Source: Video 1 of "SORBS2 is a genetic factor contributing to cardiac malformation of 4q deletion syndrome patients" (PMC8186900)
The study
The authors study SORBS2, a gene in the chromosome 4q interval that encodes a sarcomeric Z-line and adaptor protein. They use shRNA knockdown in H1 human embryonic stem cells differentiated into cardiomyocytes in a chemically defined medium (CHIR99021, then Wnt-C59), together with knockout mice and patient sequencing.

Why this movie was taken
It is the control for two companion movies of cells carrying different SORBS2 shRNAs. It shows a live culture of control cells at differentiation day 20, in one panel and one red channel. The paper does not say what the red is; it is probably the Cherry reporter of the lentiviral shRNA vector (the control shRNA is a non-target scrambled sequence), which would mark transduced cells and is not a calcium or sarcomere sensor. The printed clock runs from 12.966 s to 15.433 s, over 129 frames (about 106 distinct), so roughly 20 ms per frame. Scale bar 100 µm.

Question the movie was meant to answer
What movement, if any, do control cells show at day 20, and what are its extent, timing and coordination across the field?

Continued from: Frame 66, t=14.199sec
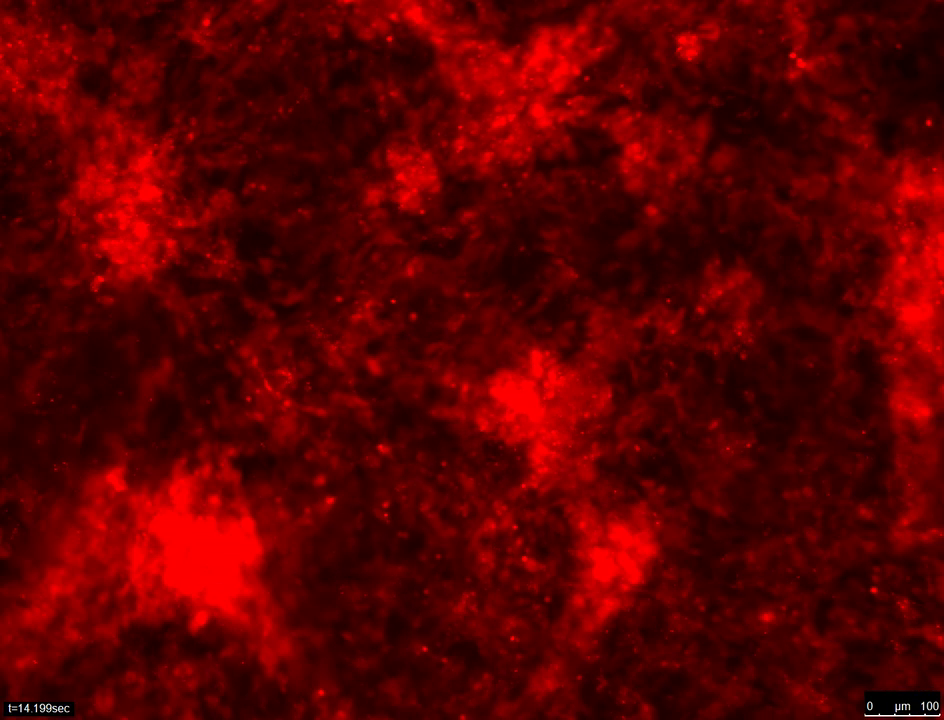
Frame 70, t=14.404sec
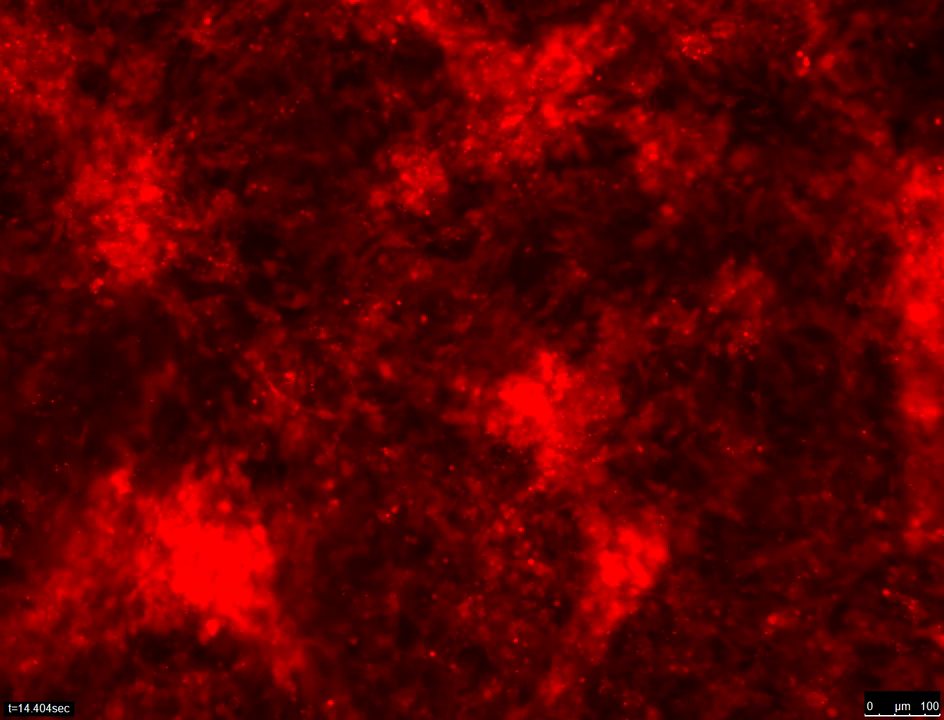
Most of the control sheet relaxes from the second beat, while the upper right is only now shortening. Averaged over the field, tissue area returns to within about half a percent of its first value. The upper-left, upper-middle and central tissue each regain 3–5%, and the lower-left about 6%, though it still lies about 5% below its first size. The central and lower-right clusters shift rightward by about 12–13 µm and upper-right cells by about 21 µm, but right-edge cells move outward by only 10–15 µm. Tissue between the upper-left and upper-right clusters therefore lengthens by about 3%, while that between the upper-right cluster and the edge shortens by about 2–3%. The lower-left cluster moves another 16 µm inward and the upper-left one stays nearly in place. This uneven strain argues against drift alone.

Calcium is probably falling across most of the sheet and cross-bridges detaching, with right-hand cells the last to shorten and lower-left cells slow to let go; pull from beyond the field is also possible.

As in the first beat, the lower-left cells go inward as the centre reverses, and shortening passes from left to right, suggesting a repeatable regional sequence.

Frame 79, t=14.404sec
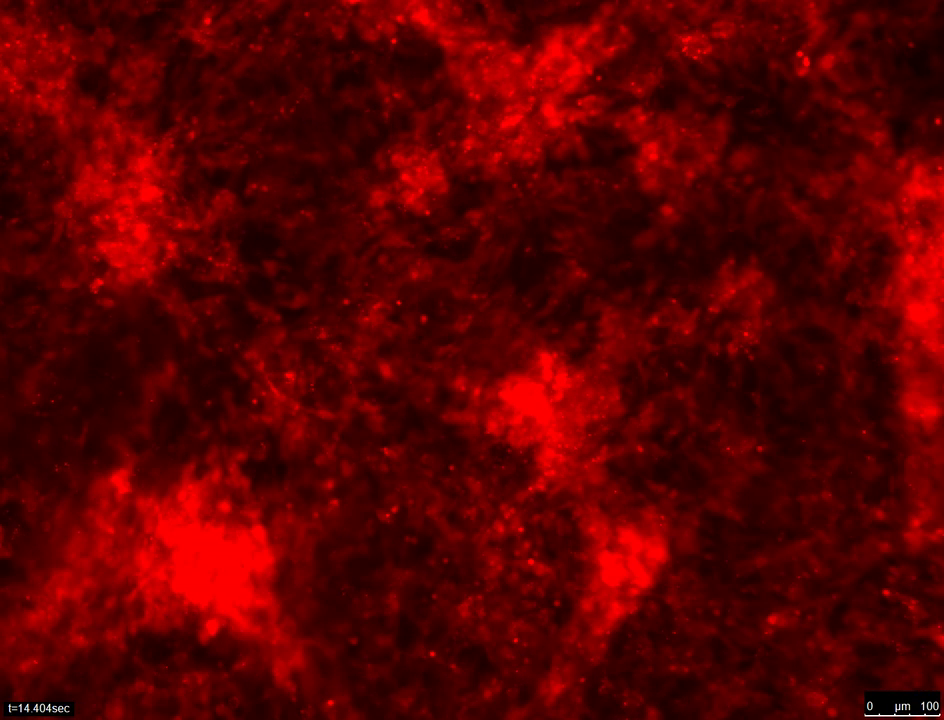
The control sheet shows no new movement: the upper-left and lower-left clusters, the central cluster and single puncta keep their positions while the clock stays at 14.404 s. This is one recorded image held again, so it does not show cardiomyocytes sustaining their second contraction.

The tissue is known only at one instant of relaxation, with most of the sheet near its first recorded lengths but the lower-left and upper-right tissue still shortened, by about 5% and 2% of their area. Myosin is probably still attached in those regions while calcium has already fallen elsewhere, but passive pull between neighbours could produce the same pattern.

Eight distinct time points over 1.44 s now cover one beat and most of a second. If the regional order repeats, the lower-left cells should recoil last, after roughly another 0.4–0.6 s. An earlier or absent recoil would instead point to beat-to-beat variation.

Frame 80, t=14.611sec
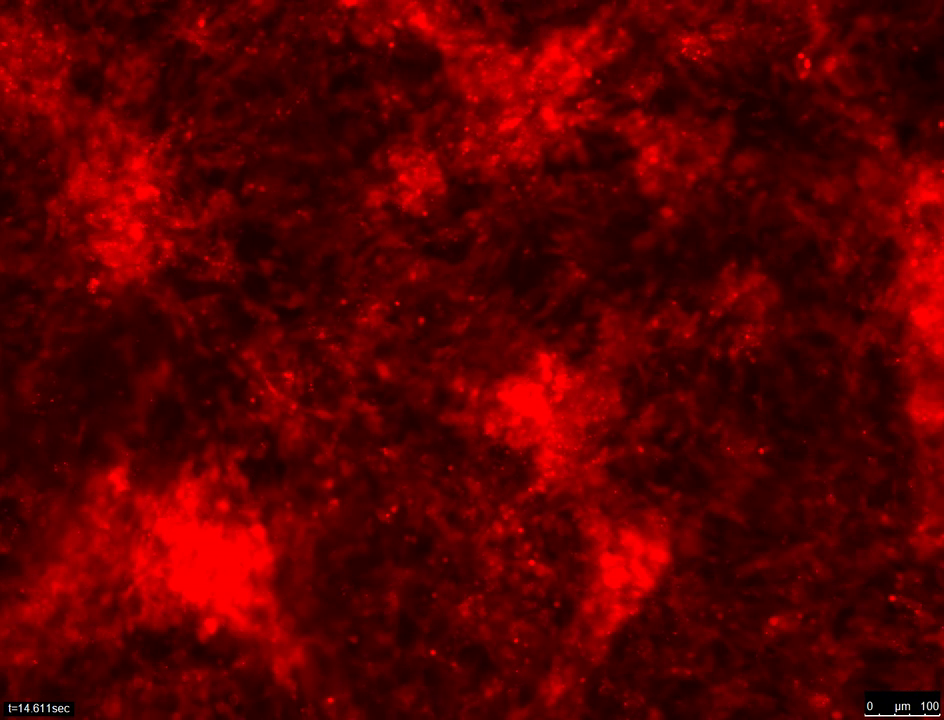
The control sheet lengthens again from both sides, most simply because its cardiomyocytes are relaxing from the second beat. Right-edge cells move outward by roughly 5–10 µm and the upper-left cluster backs off by about 5 µm the other way, while the central cluster nearly holds still. Tissue between centre and right edge therefore stretches by about 1–2%; motion in opposite directions argues against drift.

This matches the right-side recoil seen about 1.03 s earlier and supports a repeating regional sequence. The step at the right edge is smaller, perhaps because its outward movement had already begun one sample earlier. The lower-left cells stop moving inward and shift outward by only about 3 µm, so most of their inward excursion remains.

Calcium is probably falling and cross-bridges detaching, with elastic strain extending the tissue. Slower relaxation at lower left, or neighbours still pulling, could explain the lag; the next steps should show its main recoil.

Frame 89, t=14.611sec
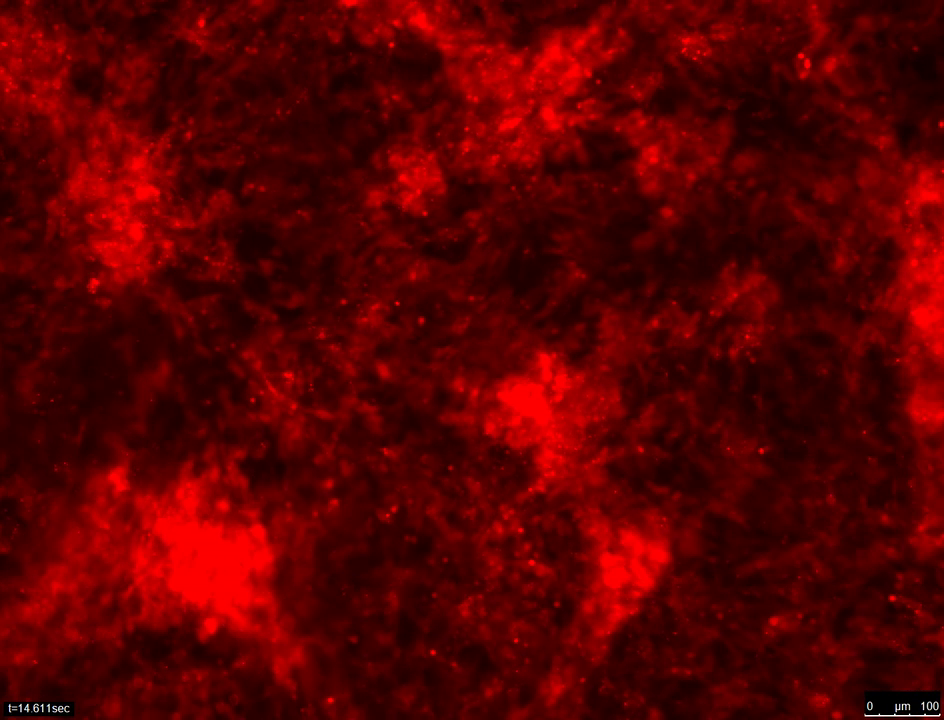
The control sheet shows no new movement: the lower-left cluster, the central cluster and single puncta stay in place while the clock remains at 14.611 s. The same recorded image is held, so it does not show cardiomyocytes pausing in relaxation or resting between beats.

The tissue is therefore known only at one instant of uneven recoil, with the right side lengthening and the lower-left cells still mostly drawn inward. Calcium clearance and cross-bridge detachment probably lag at lower left, but pull from neighbours could hold those cells in just as well.

Nine distinct time points over 1.65 s now cover one full beat and the second through early relaxation. The expected late recoil at lower left remains untested. If it comes within the next two clock steps, the regional order will have repeated across two beats, which would favour a stable pattern of activation or mechanical loading over chance variation.

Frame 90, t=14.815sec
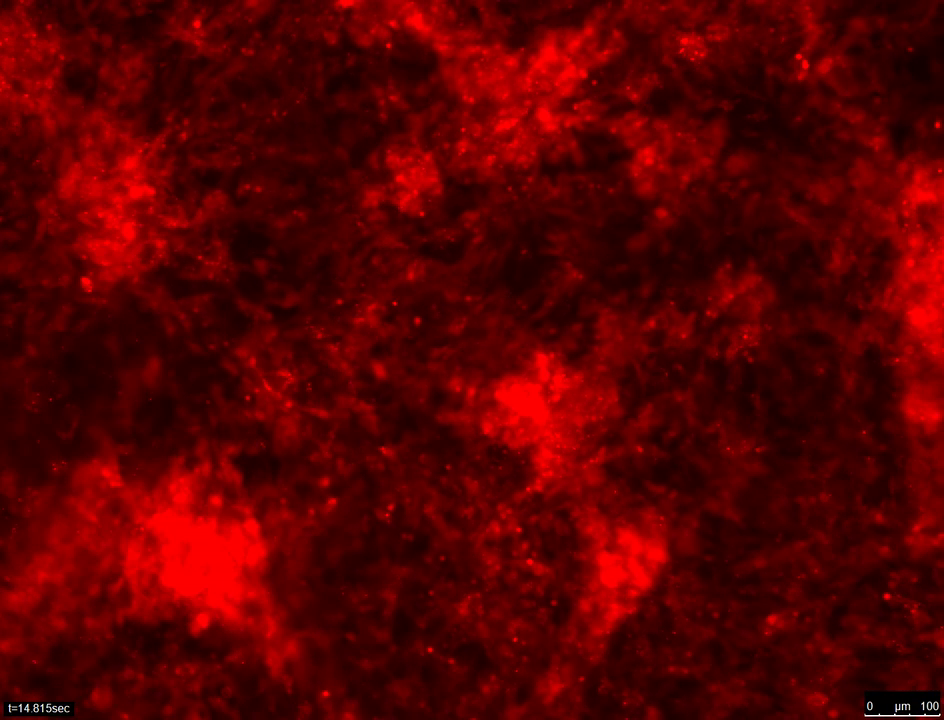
The predicted late recoil at lower left arrives and the control sheet returns almost to its first recorded shape. The lower-left cluster moves about 12 µm outward and its tissue regains about 2–3% of its area, which brings it back close to its first size. Puncta toward the centre follow by about 5–9 µm and the central cluster by about 3 µm, so the tissue between lengthens by nearly 1%. The upper-left cluster also backs outward by about 9 µm.

Cross-bridges are probably releasing as calcium falls, letting stored elastic strain pull these cells out. Two matching beats favour a stable pattern, set by activation timing, slower relaxation or mechanical loading, over chance variation.

Right-edge cells move inward by only about 4 µm, much like the central cluster, so they return with the sheet and show no sign of starting the next beat. Cell positions across the field now lie within about 1 µm of those recorded 1.85 s earlier, and no region is appreciably shorter or longer. The tissue is therefore at or near its longest, most relaxed state, and it recovers elastically with little lasting displacement.

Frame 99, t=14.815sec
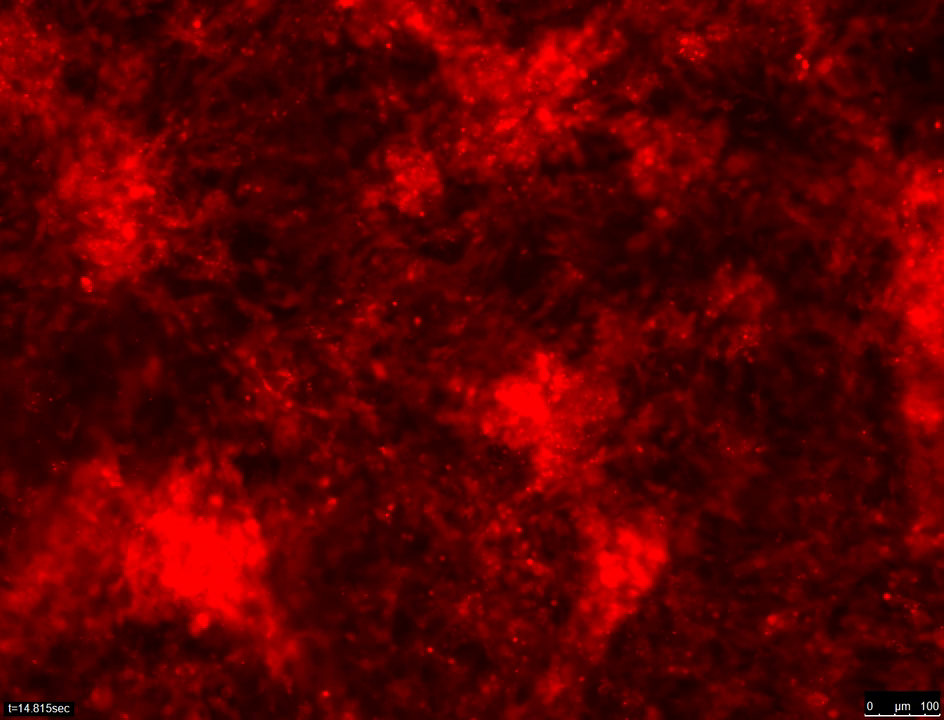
The control sheet shows no new movement: the central cluster, the lower-left cluster and single puncta all keep their positions while the clock stays at 14.815 s. The same recorded image is held, so it does not show how long cardiomyocytes stay in diastole.

The tissue is known only at one instant, with every region close to its first recorded size. Calcium is probably low throughout and few cross-bridges attached, but a brief pass through this state and a true resting pause would look the same in one image.

Ten distinct time points over 1.85 s now cover two beats. The whole field returns to its starting positions after 1.85 s, whereas upper-left shortening was sampled at 13.171 and 13.994 s. Two equal beats of about 0.925 s fit both, with the second beat caught about 0.1 s earlier in its course than the first. A third contraction should then appear at one of the next two clock steps, beginning on the left.

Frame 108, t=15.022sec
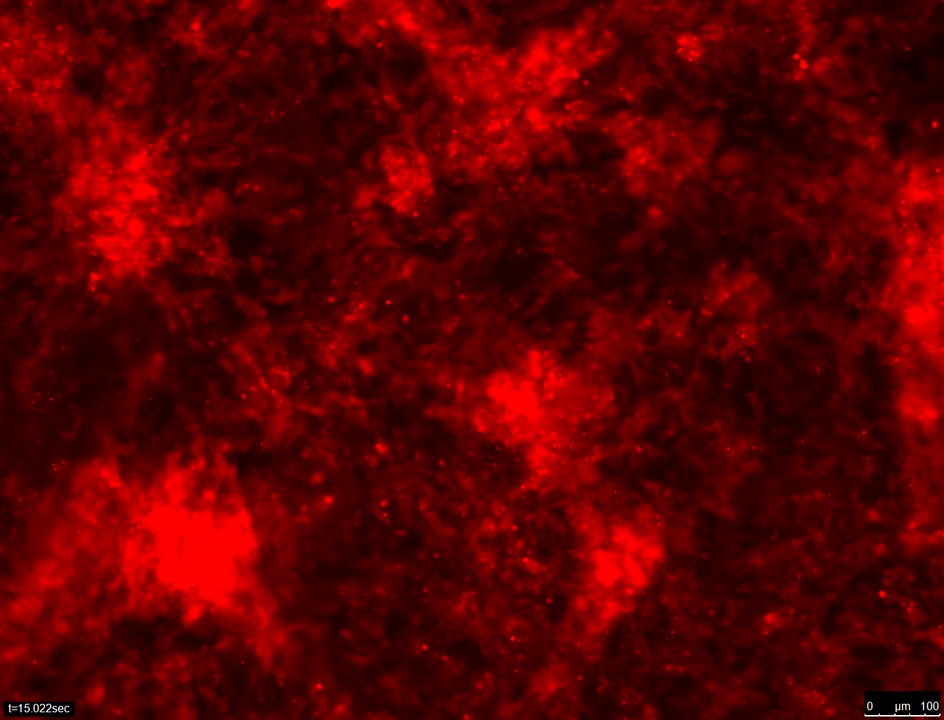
The predicted third contraction arrives at the first of the two expected steps and again starts on the left. The tissue around the upper-left cluster loses about 10% of its area, the lower left about 7% and the upper middle about 4%, while the centre and right are unchanged or slightly stretched. The upper-left cluster moves inward by about 9 µm and the central cluster about 9 µm toward it, shortening the tissue between them by roughly 3%. Right-edge and lower-right cells follow the centre by only about 4–6 µm, as in the first beat. Opposed, graded motion again excludes simple drift.

The lower-left cluster compacts from both sides: its inner edge and core shift outward by 12–16 µm while its outer margin comes about 5 µm inward, and it looks slightly brighter. This repeats its behaviour at the start of the first beat, so its cardiomyocytes are probably shortening locally as calcium rises, while the cells above pull on them.

Upper-left shortening has now been sampled 0.82 and 1.03 s apart, averaging about 0.93 s, near 65 beats per minute. Given 0.2 s sampling, this fits a regular rhythm, with each beat caught at a slightly different phase, but also modest irregularity.

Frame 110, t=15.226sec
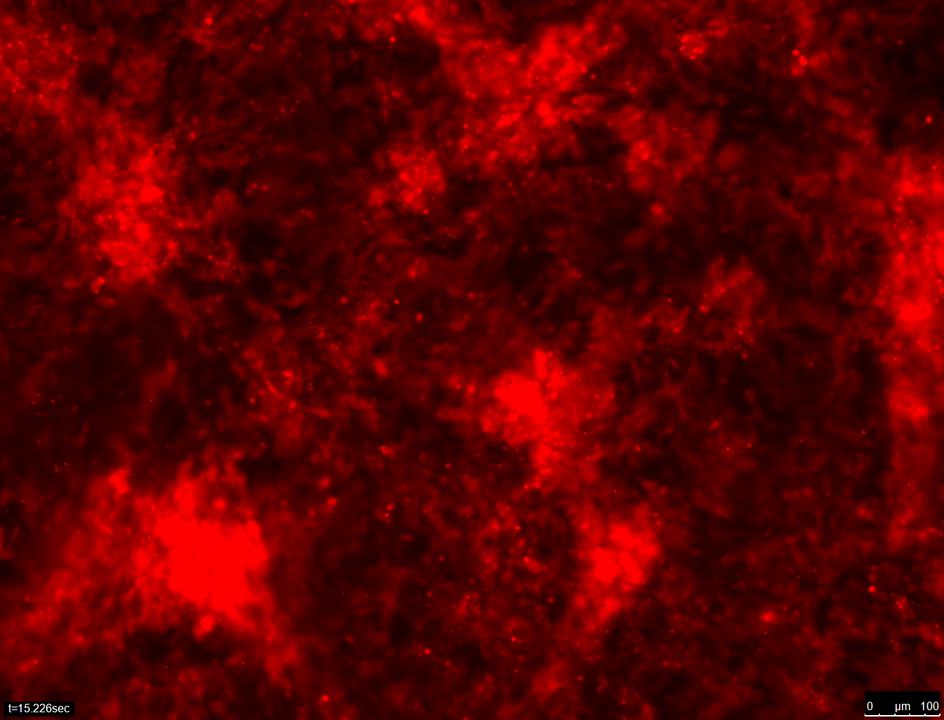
The third beat moves to the centre and right and closely repeats the first. The lower-left cluster moves about 20 µm toward the lower middle of the culture, the central cluster reverses rightward by about 5 µm, and the upper-left one continues inward by about 10 µm. Right-edge cells move about 10–12 µm the opposite way, so the tissue from centre to right edge shortens by about 3%. The tissue around the upper-left cluster meanwhile regains about 6% of its area, so the left again relengthens as the right shortens. Such convergence rules out simple drift.

Puncta just inward of the lower-left cluster move only about 10 µm, so the strip between narrows by roughly 4%. Sarcomeres there may be shortening, or the strip may be passively compressed.

The same two-step pattern appeared 1.85 s earlier. If two beats separate them, the average period is about 0.925 s, and the second beat was sampled half a step off. Pacemaking and the spread of activation are probably stable, although only the sum of the two intervals is well constrained.

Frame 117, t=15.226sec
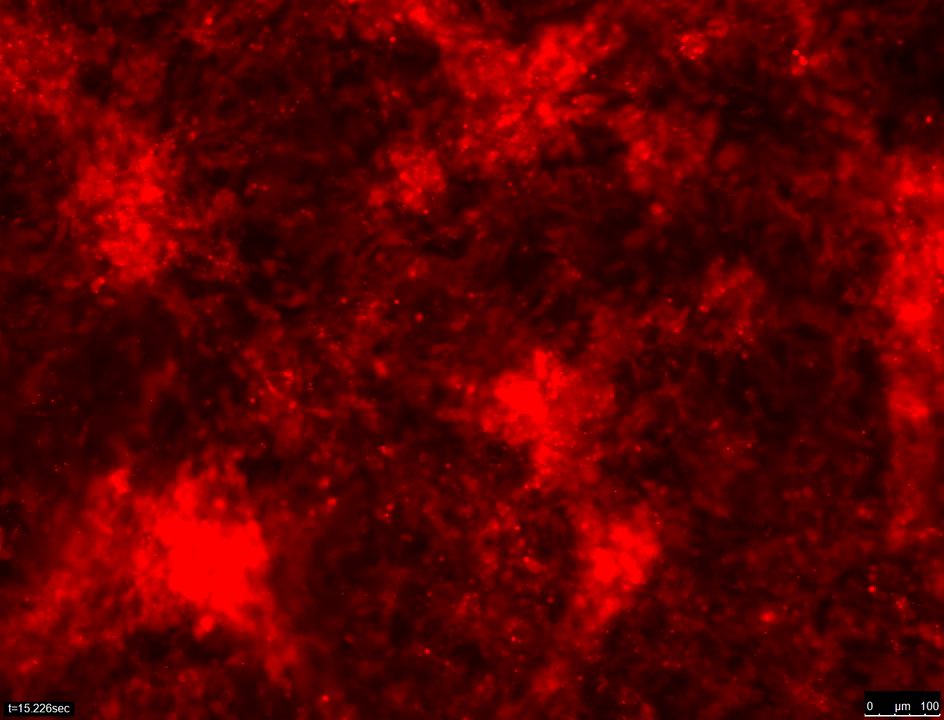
The control sheet shows no new movement: the lower-left cluster, the central cluster and single puncta keep their positions while the clock stays at 15.226 s. This is one recorded image held again, so it does not show cardiomyocytes sustaining their third contraction.

The tissue is known only at one instant of the mixed phase, with the left-hand clusters drawn inward and the tissue from centre to right edge shortened. Myosin is probably still pulling in the centre and on the right while calcium may already be falling at the upper left, though passive pull between neighbours could look the same.

Twelve distinct time points over 2.26 s now cover two full beats and part of a third. If the match with the first beat, 1.85 s earlier, holds, the next clock step should show right-edge cells swinging outward while the lower-left ones stay drawn in. A different pattern would weaken the case for a stable rhythm and regional order.

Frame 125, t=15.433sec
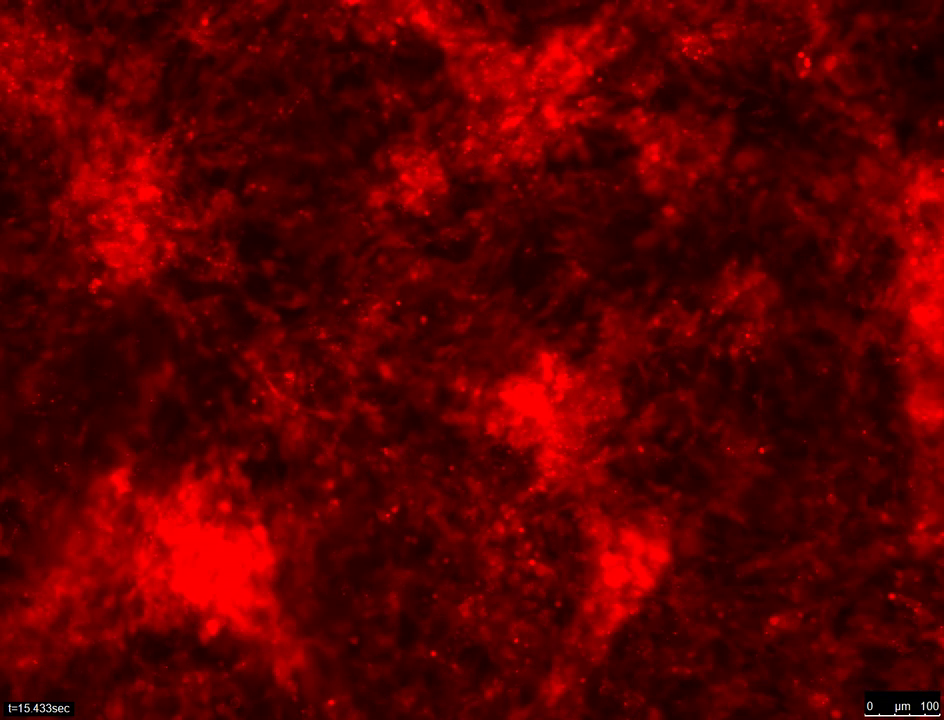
The sheet relaxes from the third beat while the lower-left cells stay drawn in, as predicted, so this beat has now matched the first through three successive samples. Right-edge cells swing outward by about 16–22 µm and the lower-right cluster by about 15 µm, but the central cluster by only about 8 µm, stretching the tissue between centre and edge by roughly 2–3%. The upper-left cluster backs off by about 6 µm, while the lower-left one still creeps inward by about 7 µm, although its tissue has regained part of its area. Such graded, opposed shifts exclude simple drift.

Cross-bridges are probably detaching across the centre and right as calcium falls, though pull from outside the field remains possible.

Cell positions again lie within about 1 µm of those 1.85 s earlier. Two regular beats of about 0.925 s, near 65 per minute, fit best: the second beat's images fall between those of the other two in one smooth sequence, so alternation between unlike beats is less likely. The control cells therefore show recurrent, field-wide contraction that passes from left to right and relaxes last at lower left. The final lower-left recoil and the electrical path remain unseen.

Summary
Cardiomyocytes derived from stem cells depolarise spontaneously, release calcium and engage myosin on actin. Z-lines are drawn together, and junctions and adhesions pass the force across the sheet. The red signal reports none of these steps, so contraction is inferred from how clusters and puncta moved.

Three beats were caught, each shortening the left of the sheet first. Tissue around the upper-left cluster lost about 7–10% of its area (13.171, 13.994, 15.022 s). At 13.994 s it did so alone; at 13.171 and 15.022 s the lower left and upper middle had joined. The centre and right shortened by about 2–4% in the later images (13.377, 14.199, 15.226 s) and then lengthened (13.583, 14.404–14.611, 15.433 s). The lower-left cells relaxed last, recovering by 13.994 and 14.815 s, probably as calcium fell and elastic strain was released. The third recoil lies beyond the movie's end.

The cells at 14.815 s lie within about 1 µm of where they were at 12.966 s, and those at 15.433 s match 13.583 s. The sheet therefore returns elastically with little net drift, and the first image was probably near full relaxation.

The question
The movie answers it largely. Control cells clearly contract at day 20: three beats, with regional displacements of about 5–25 µm per step, local area loss up to about 10% on the left and a few percent elsewhere. The 1.85 s repeat suggests two beats of about 0.925 s, near 65 per minute. Movement spans the whole field, coordinated but staggered, with shortening passing from left to right over roughly 0.2 s and the lower left relaxing last.

The file holds only 13 distinct images, about 0.2 s apart. Peak shortening, contraction speed, true onset and any excitation wave are therefore unresolved. This movie alone cannot show what SORBS2 contributes.

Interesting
1. Shortening starts at the upper left and reaches the centre and right later in all three beats; before they shorten, parts of the right are stretched (13.171, 15.022 s). I am confident of this mechanical order, not of its cause. In other stem-cell-derived sheets, contraction began at several sites although excitation crossed in one direction [PMC7511828], and complex motion arose on rigid surfaces despite uniform action potentials [PMC9299844]. Fast voltage or calcium imaging beside displacement would separate activation from mechanics.

2. The lower-left tissue still lacks about 4% of its area when most of the sheet has recovered (13.583, 14.611, 15.433 s). Its cells may clear calcium more slowly or be held in by neighbours. I am fairly sure of the lag. Calcium imaging with traction-force microscopy, or cutting the tissue between regions, would test it.

3. The second beat's images fall between those of the first and third in one smooth sequence, so regular pacemaking caught at different phases is likely and alternation between unlike beats less so. Any resting pause must be short: the sheet is near its longest at 14.815 s and shortened on the left by 15.022 s. Recording at 100 frames per second for a minute, with and without pacing, would decide both.

